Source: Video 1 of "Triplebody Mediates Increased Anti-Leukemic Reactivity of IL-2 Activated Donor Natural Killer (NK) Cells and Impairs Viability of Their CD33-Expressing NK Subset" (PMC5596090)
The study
The authors expand human donor natural killer (NK) cells in IL-2 and test them against leukemia cells with or without a triplebody, ULBP2-aCD19-aCD33, a protein built to bind NKG2D on NK cells and CD19 and CD33 on leukemia cells.

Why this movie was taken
To follow contacts between individual living cells. NK cells expanded for 10-14 days (effectors, CFSE, shown green) and cells of the human B-cell precursor leukemia line BV-173 (targets, eFluor 450, shown red) were mixed 5:1 on chamber slides at 37°C, with or without 10 µg/ml triplebody. Fluorescence is overlaid on transmitted light. Co-culture lasted 8 h; the matching figure shows tracking runs of 0-86.5 min (with triplebody) and 0-105.5 min (without). The text cites the movie for two separate runs; their order in this file, and whether it holds both, is unsure. The file opens with a title card. Frame interval and scale are not given.

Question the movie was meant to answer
How do NK cells and leukemia cells move and make contact with each other and with their own kind, and does this differ with the triplebody?

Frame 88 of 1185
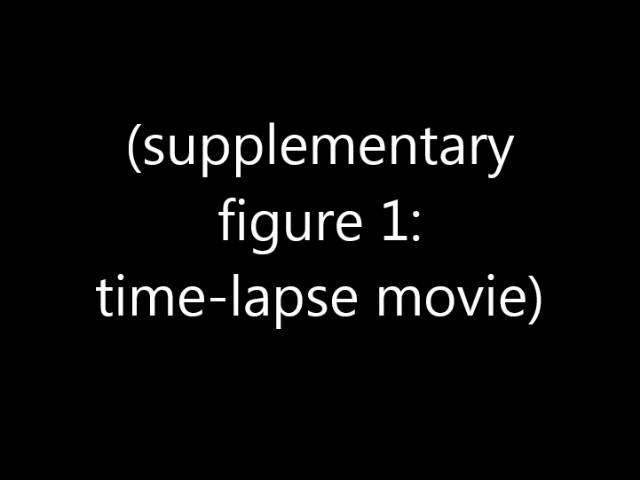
The system is a mixed culture of human NK cells, expanded in IL-2 and loaded with CFSE, and BV-173 B-cell precursor leukemia cells labelled with eFluor 450, at five killers per target. In other work, IL-2-expanded NK cells crawl by actin-driven protrusion, touch neighbours briefly, and weigh activating against inhibitory signals at each contact. When activation wins, LFA-1 adhesion tightens, actin gathers at the interface, and the NK cell polarises its lytic granules toward the target to release perforin and granzymes. NKG2D, which signals through DAP10 in human NK cells, is one such activating receptor, and tumour cells can escape it by displaying little ligand.

The triplebody supplies that ligand: its ULBP2 part should engage NKG2D while its other arms hold CD19 and CD33 on the leukemia cell. If it works as a bridge, NK–leukemia contacts should become more frequent, longer or more productive, whereas contacts between cells of the same kind need not change. IL-2-activated NK cells may also bind and kill without it, so the untreated run matters.

This frame is only a title card; no cells are visible, so the starting state, including any existing contacts and which condition comes first, cannot yet be judged.

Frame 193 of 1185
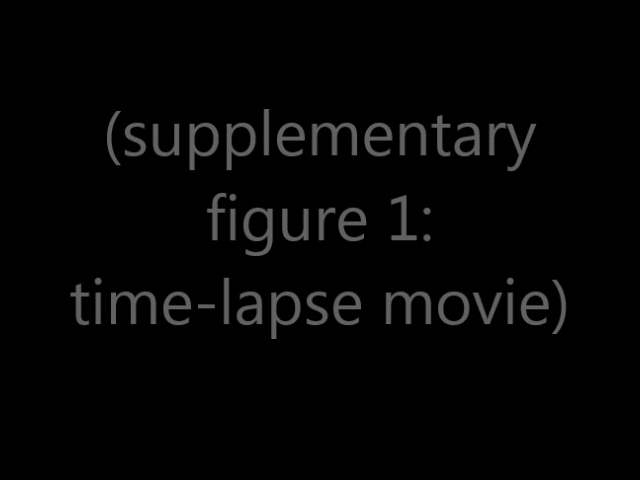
The NK and leukemia cells have still not appeared: the title card is only fading out, so this interval tells us nothing about their movement, contacts or survival, and no culture time can be assigned to it.

When the cells do come into view, the first images may not show a naive mixture. Cells placed together on a chamber slide settle and touch within minutes, and at five NK cells per target many leukemia cells would probably have an NK neighbour by chance alone. Proximity at the start is therefore weak evidence for triplebody bridging. Stronger evidence would be an NK cell that stops crawling on reaching a leukemia cell, flattens against it and stays, while NK–NK encounters remain brief. Blebbing, or loss of eFluor 450 from the held target, would suggest that the contact had become lethal.

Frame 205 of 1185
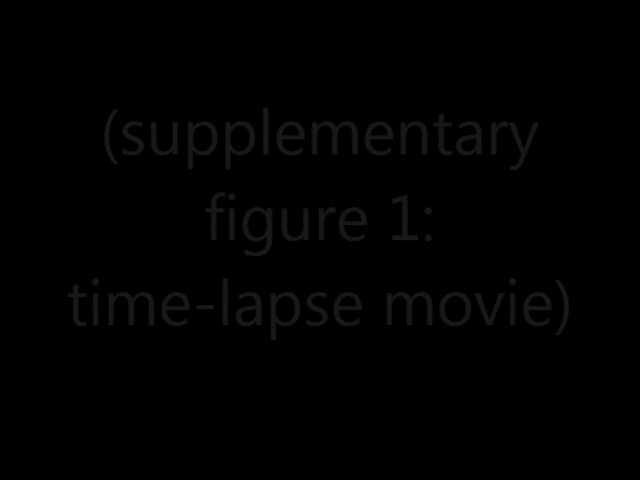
The NK and leukemia cells are still out of view: only the title card is fading further, so this interval adds no evidence about crawling, contact or killing, and the darkening reflects no loss of CFSE or eFluor 450 from any cell.

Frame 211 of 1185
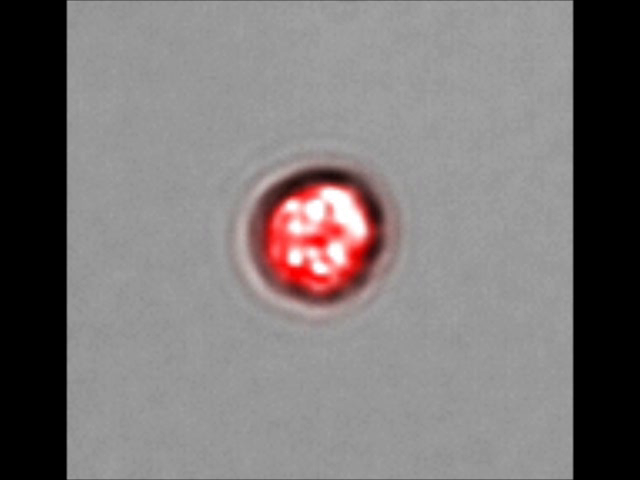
A single BV-173 leukemia cell, identified by its eFluor 450, is now in view with no NK cell touching it, so this run begins with an unengaged target. My earlier expectation that most leukemia cells would already have an NK neighbour does not hold for this close field, which was probably chosen around one cell and says little about the 5:1 mixture.

The cell is nearly round, with no leading edge or trailing tail, as expected of a weakly adherent leukemia line at rest. Its smooth, unblebbed border and strong dye retention suggest an intact membrane and no ongoing killing. eFluor 450 couples to cell proteins, so its patchiness probably reflects uneven protein or vesicle content, although the brightest patches look saturated and their intensity should not be compared.

One image cannot show motility, and nothing here identifies the triplebody condition. If triplebody is present, it could already coat CD19 and CD33 invisibly.

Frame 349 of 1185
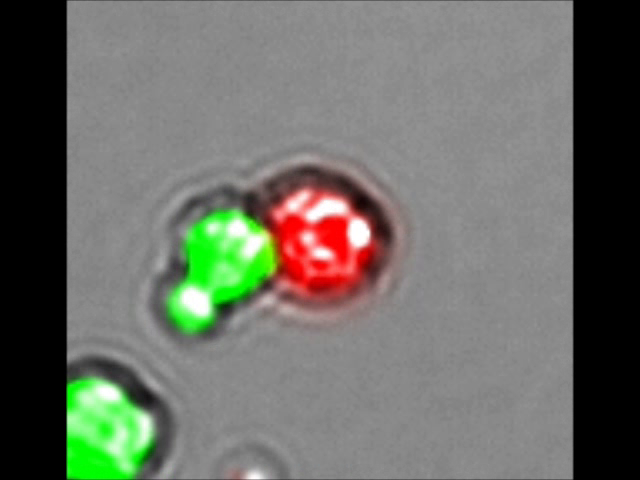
An NK cell finds the BV-173 cell and forms a conjugate with it, but it is not the first to come near. An earlier NK cell passes close to the target, beside a pale, granular leukemia cell with little eFluor 450, and moves on without visibly attaching. The second arrives from the opposite side with a broad front and a thin, knobbed tail, probably a uropod. It touches with one corner, then moves about a third of the way round the target on a narrow contact before rounding up and broadening it. This is the same NK cell throughout, and its movement around the target slows at the end, which fits scanning giving way to stable adhesion, probably through LFA-1 and actin. CFSE cannot show granule polarisation, and mixed signal at the border may be optical overlap.

A third NK cell then passes beneath the pair, brushing the attached cell's tail without joining. Selection thus happens at the level of single encounters. The target stays roundish and dye-filled, without sustained blebbing. Triplebody bridging would fit this, but so would natural recognition by IL-2-activated NK cells.

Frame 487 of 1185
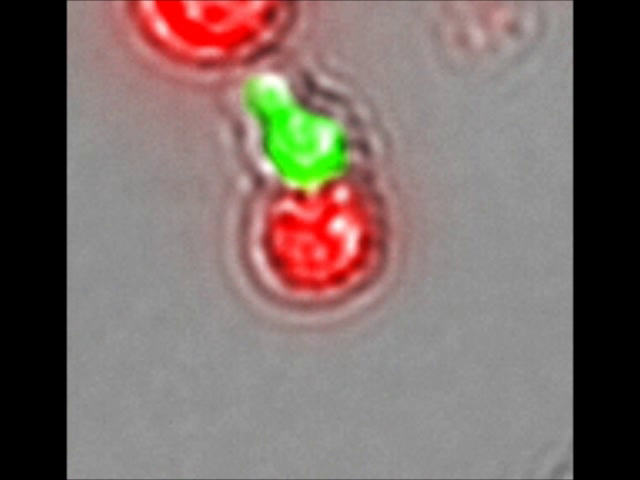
The NK cell keeps hold of the BV-173 cell throughout, but the pair does not stay still. After a small backward step, the attachment swings about halfway round, with the NK front against the target and the knobbed tail trailing outward. During much of this swing the target's internal dye pattern turns in the same direction and by a similar amount, so the two cells probably rotate together as a firmly joined pair. The NK cell may slide over the surface at other steps. The contact may therefore be more fixed than its changing direction suggests, which would fit firm adhesion, perhaps through LFA-1 and actin.

The leukemia cell becomes angular midway, then rounds up again, perhaps under tension from the NK cell or its own cortex. It keeps its dye and shows no sustained blebbing. The haze also surrounds other leukemia cells, so it is not evidence of leakage. Another leukemia cell comes right up to the target's free side and travels round it with a second NK cell close behind; both then leave. A further leukemia cell passes over the NK cell's tail. None joins, and the triplebody condition remains unknown.

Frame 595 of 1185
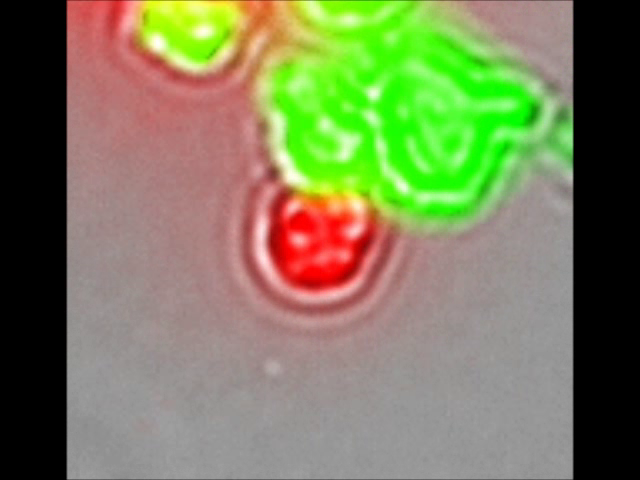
The NK cell keeps its grip on the BV-173 cell, and at the end a much larger NK cell docks onto it. For most of the interval the contact only rocks over one side of the target, with the probable uropod trailing outward, so the earlier wide swing has given way to a more confined attachment, perhaps a maturing synapse. A leukemia cell, a small faintly dyed body that may be an apoptotic fragment, and another NK cell all come close to the tail. The NK cell and the fragment move off together, and nothing joins the pair.

The large NK cell then appears and closes in over several images, presses against the flank of the small NK cell, and spreads until a lobe also reaches the target's shoulder. The original NK cell stays recognisable between them, with its front still on the leukemia cell and its tail still outward. The newcomer may have crawled in, or the pair may have drifted toward it. More NK cells lie just beyond. Mixed signal where cells overlap does not prove dye transfer.

The target remains rounded and dye-filled, so prolonged contact has not visibly killed it.

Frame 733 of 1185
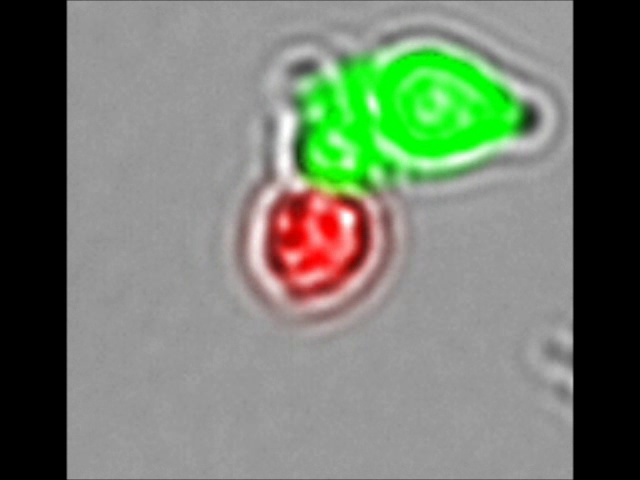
The leukemia cell stays bound to its original NK cell while the surrounding crowd thins, leaving a chain of leukemia cell, smaller NK cell and larger NK cell. The smaller cell is the one that first made the conjugate: its front is still on the target and its knob still points away. The larger NK cell first pushes a lobe along the target, then withdraws it and settles into a teardrop with a CFSE-poor knob, probably a uropod, pointing outward. Afterwards the chain barely moves, suggesting firm adhesion. NK–NK contact here is also persistent, so persistence alone cannot show triplebody bridging.

The smaller NK cell's knob was filled with CFSE earlier and becomes poor in it now. Thinning of the tail or early damage to this cell could explain that, and bleaching may add to it.

After the lobe withdraws, the target's free flank beside the interface becomes pale and irregular, bulging outward, then looks smoother and rounder again. This may be transient blebbing, perhaps early injury, but rotation or focus could contribute. Its eFluor 450 changes only slightly, so leakage or death is not shown. Two round NK cells and a granular one poor in CFSE, probably damaged, pass without joining.

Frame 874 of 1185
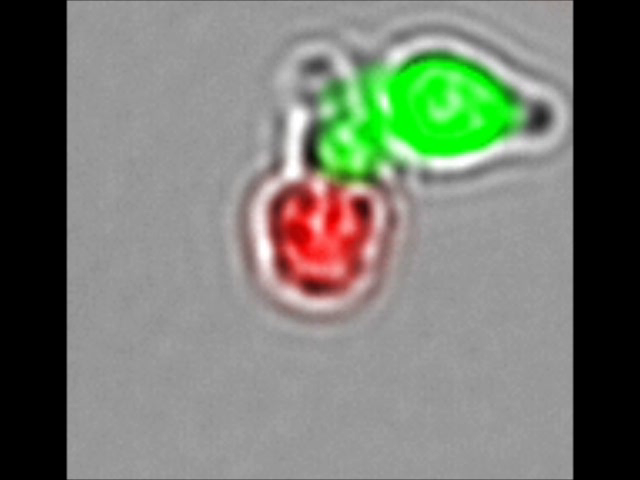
The leukemia cell remains alive-looking and active while the two NK cells hold almost still. Its outline shifts from round to angular to oval, then tapers and ends squarer and flatter beside the interface. Its internal texture also keeps rearranging, which fits ongoing actomyosin activity in its cortex, or the cell turning on its attachment. Its free flank briefly turns pale and irregular again midway, then recovers at once. It keeps its eFluor 450, so such bulging now looks more like repeated, reversible reshaping than progressive injury.

Both NK cells keep their positions and outward knobs, so they neither crawl nor scan. This could be a stable synapse, but the smaller NK cell, the original attacker, looks granular, its knob loses nearly all remaining CFSE and its body fades too. Its knob stays sharply outlined in transmitted light, so defocus alone is an unlikely cause. It may be bleaching or losing viability, in which case its adhesion could be passive. Saturation would hide similar fading in its larger neighbour.

Another NK cell and a few granular, almost unlabelled cells appear at a distance and do not join. Long contact has still not visibly killed this target.

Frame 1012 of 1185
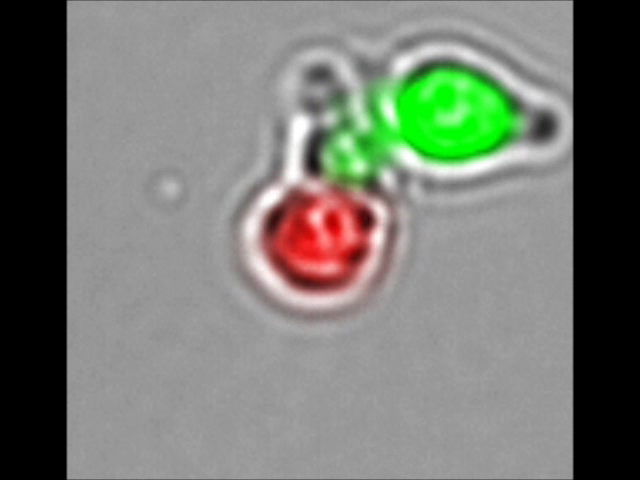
The two NK cells keep holding the leukemia cell without crawling, scanning or visibly killing it, while the target stays the mobile partner: one flank beside the interface pushes out pale lobes early on, then it rounds up, turns angular and broadens. Its dye pattern keeps shifting, which fits a living, contractile cortex or small turns on its attachment, and each bulge is reversible.

A second leukemia cell first lingers close against the larger NK cell's outer flank, then passes over the smaller NK cell's CFSE-poor knob, moves round the free side of the cluster and leaves. Neither NK cell turns or sends out a new front. Drift could explain its path as well as crawling. Either way, these passing touches made no lasting bond, perhaps because the adhesive machinery lies elsewhere or the NK cells are unresponsive.

CFSE keeps fading in the smaller NK cell, the bright area of the larger one shrinks, and the target's eFluor 450 dims slightly. Bleaching probably contributes to all three, but because the larger NK cell is saturated, this cannot exclude selective decline of the smaller one. The immobility of both NK cells leaves passive sticking possible.

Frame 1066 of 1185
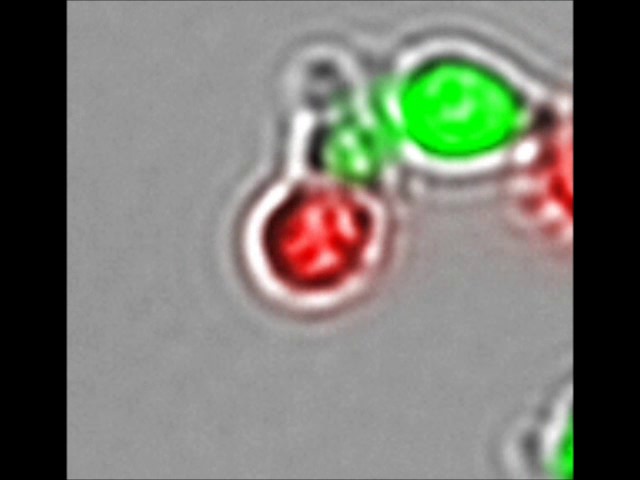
A second leukemia cell now meets the larger NK cell at its probable uropod and moves around it without drawing the NK cell off its existing partners. The newcomer approaches along one flank, presses over the CFSE-poor knob, then is next seen on the knob's other side, still close to it. The NK cell neither turns nor sends out a new front. The knob outlasts the encounter almost in place, so the touch was too weak or too brief to reorganise its polarity, or the NK cell is unresponsive.

The newcomer changes from a smooth to a lobed outline while its neighbours stay still. This favours active deformation and perhaps crawling over drift alone, although early blebbing cannot be excluded in a cell only partly in view.

The held leukemia cell briefly straightens along one flank, then rounds up again, with shifting internal texture, retained eFluor 450 and no sustained blebs. Its contact with the smaller NK cell remains non-lethal so far. Another NK cell is just entering, still well away from the cluster.

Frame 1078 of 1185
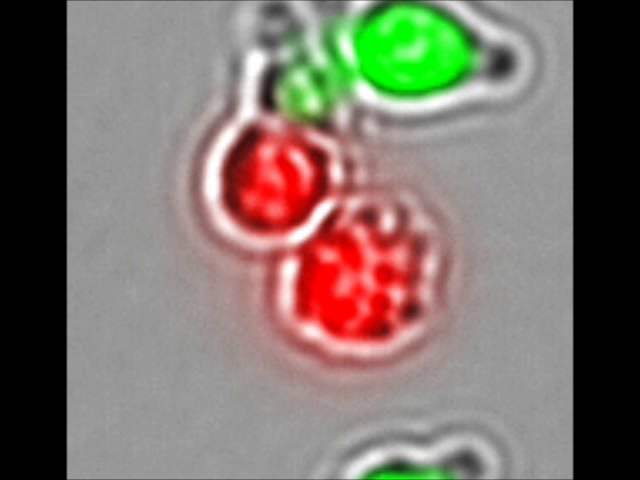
The second leukemia cell leaves the larger NK cell's knob and touches the held leukemia cell, so an NK–leukemia touch gives way to contact between leukemia cells. The knob reappears unchanged, and neither NK cell turns to follow, further evidence that this pole did not capture the newcomer. The newcomer crosses the gap within two image steps, and the touch itself is recorded in only one image, too little to call adhesion.

The unattached NK cell shifts in a similar direction relative to the cluster, without joining it. My earlier preference for crawling over drift now looks too strong: medium flow could carry both loose cells past the anchored group. However, the NK cell's knob now trails, which also fits crawling.

The newcomer has a lumpy border and coarse, vesicle-like texture, perhaps from cortical contraction or early injury, but keeps strong eFluor 450. The held cell remains round and dye-filled, with no visible killing.

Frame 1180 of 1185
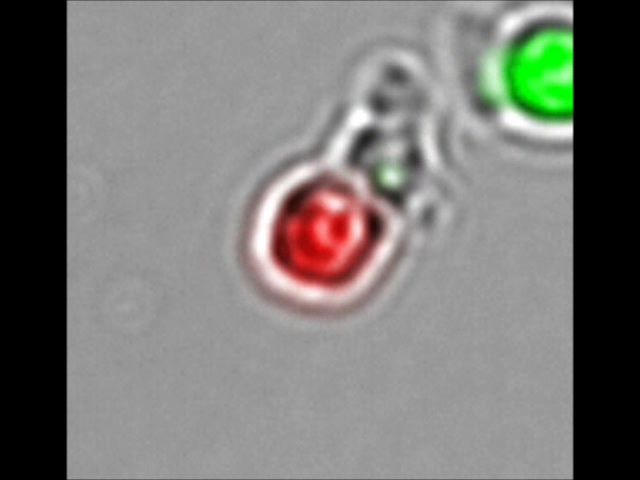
The larger NK cell finally lets go, and the leukemia cell survives the cluster's break-up without visible death. First, the second leukemia cell separates from the held one at once and leaves, so their meeting was only a brief touch. The cluster then barely changes for most of the interval, apart from the held cell's shifting texture and outline. Near the end, the larger NK cell edges away, springs back, then departs within two images, withdrawing a pale lobe and rounding its visible side. The original, smaller NK cell stays on the target as a granular body with its knob, and the pair tilts together, which suggests real adhesion.

That body keeps more than half of its faint CFSE signal when a gap first opens, then loses most of the rest by the next image, leaving one small spot. This is too sudden for bleaching. Simple glow from the neighbour is unlikely, because no such glow appears at similar distance elsewhere around it. An overlapping lobe, or leakage from a damaged cell, could explain it. The original attacker has therefore probably lost viability or become a remnant.

The target stays rounded to angular, keeps dimmer eFluor 450 and forms no sustained blebs. Long contact was not visibly lethal here, and triplebody's role remains unresolved.

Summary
IL-2-expanded NK cells search by actin-driven crawling and, in other work, convert activating contacts into lytic synapses. Triplebody should strengthen this by bridging NKG2D to CD19 and CD33. Times are frame numbers only, because no interval is given.

The file follows one BV-173 cell in one unbroken run. It began without an NK partner (211). A first NK cell passed close by without attaching (257–269); a second touched at 275, moved around the target and bound by its front. The attachment then swung halfway round, at least partly because the pair turned together (377–467), and afterwards mostly rocked. At 587–593 a larger NK cell docked on the flank of the first, making a chain that barely moved while the target kept reshaping. The first NK cell lost CFSE from its knob, then its body, and became granular. Passing leukemia cells made only brief contacts. Near 1180 the larger NK cell left, and the first stayed attached as a dim, granular body. The target did not visibly die.

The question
The movie answers partly how these cells make contact, and does not answer whether triplebody changes it. NK–leukemia contact can be very long: one NK cell stayed on one target from about 299 to the end, some nine tenths of the run. NK–NK contact also lasted (587–1175), whereas the leukemia–leukemia touch was seen in one image (1073). Persistence therefore did not distinguish target contact from contact between NK cells. Most other encounters ended without joining, so touching alone did not decide attachment. Only one run is present and no condition is labelled, so there is no comparison. The view follows the target; its own travel is hidden, and neighbours' apparent movement may partly be its own.

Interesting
1. The NK cell moved around the target early on, then the joined pair turned together (275–467). This could be scanning followed by firm adhesion. In other work, LFA-1 alone favours asymmetric spreading and migration, while NKG2D gives a symmetric synapse and a stop signal (PMC2707003). I am moderately confident of the order, less of its cause. Imaging LFA-1, actin and lytic granules, with and without NKG2D blockade, would test it.

2. The NK cell, rather than the target, looked damaged after long contact. In other work most conjugates of IL-2-activated human NK cells with targets ended in lysis (PMC1828617), so this target's survival is notable. The NK cell may have died, perhaps after contact with the larger NK cell, and then stuck passively. The CFSE loss is clear; bleaching contributes to the slow part, and an overlapping lobe of the neighbour may contribute to the final drop. Viability and caspase dyes in both cell types would test it.

3. A leukemia cell met the larger NK cell's CFSE-poor knob and was not captured (1043–1067), and another passed over the smaller cell's knob (917–923). The uropod may lack active adhesion or NKG2D signalling, or these NK cells may have been unresponsive. Confidence is low, from two encounters. Placing targets at the front or rear with tweezers while recording calcium would test it.

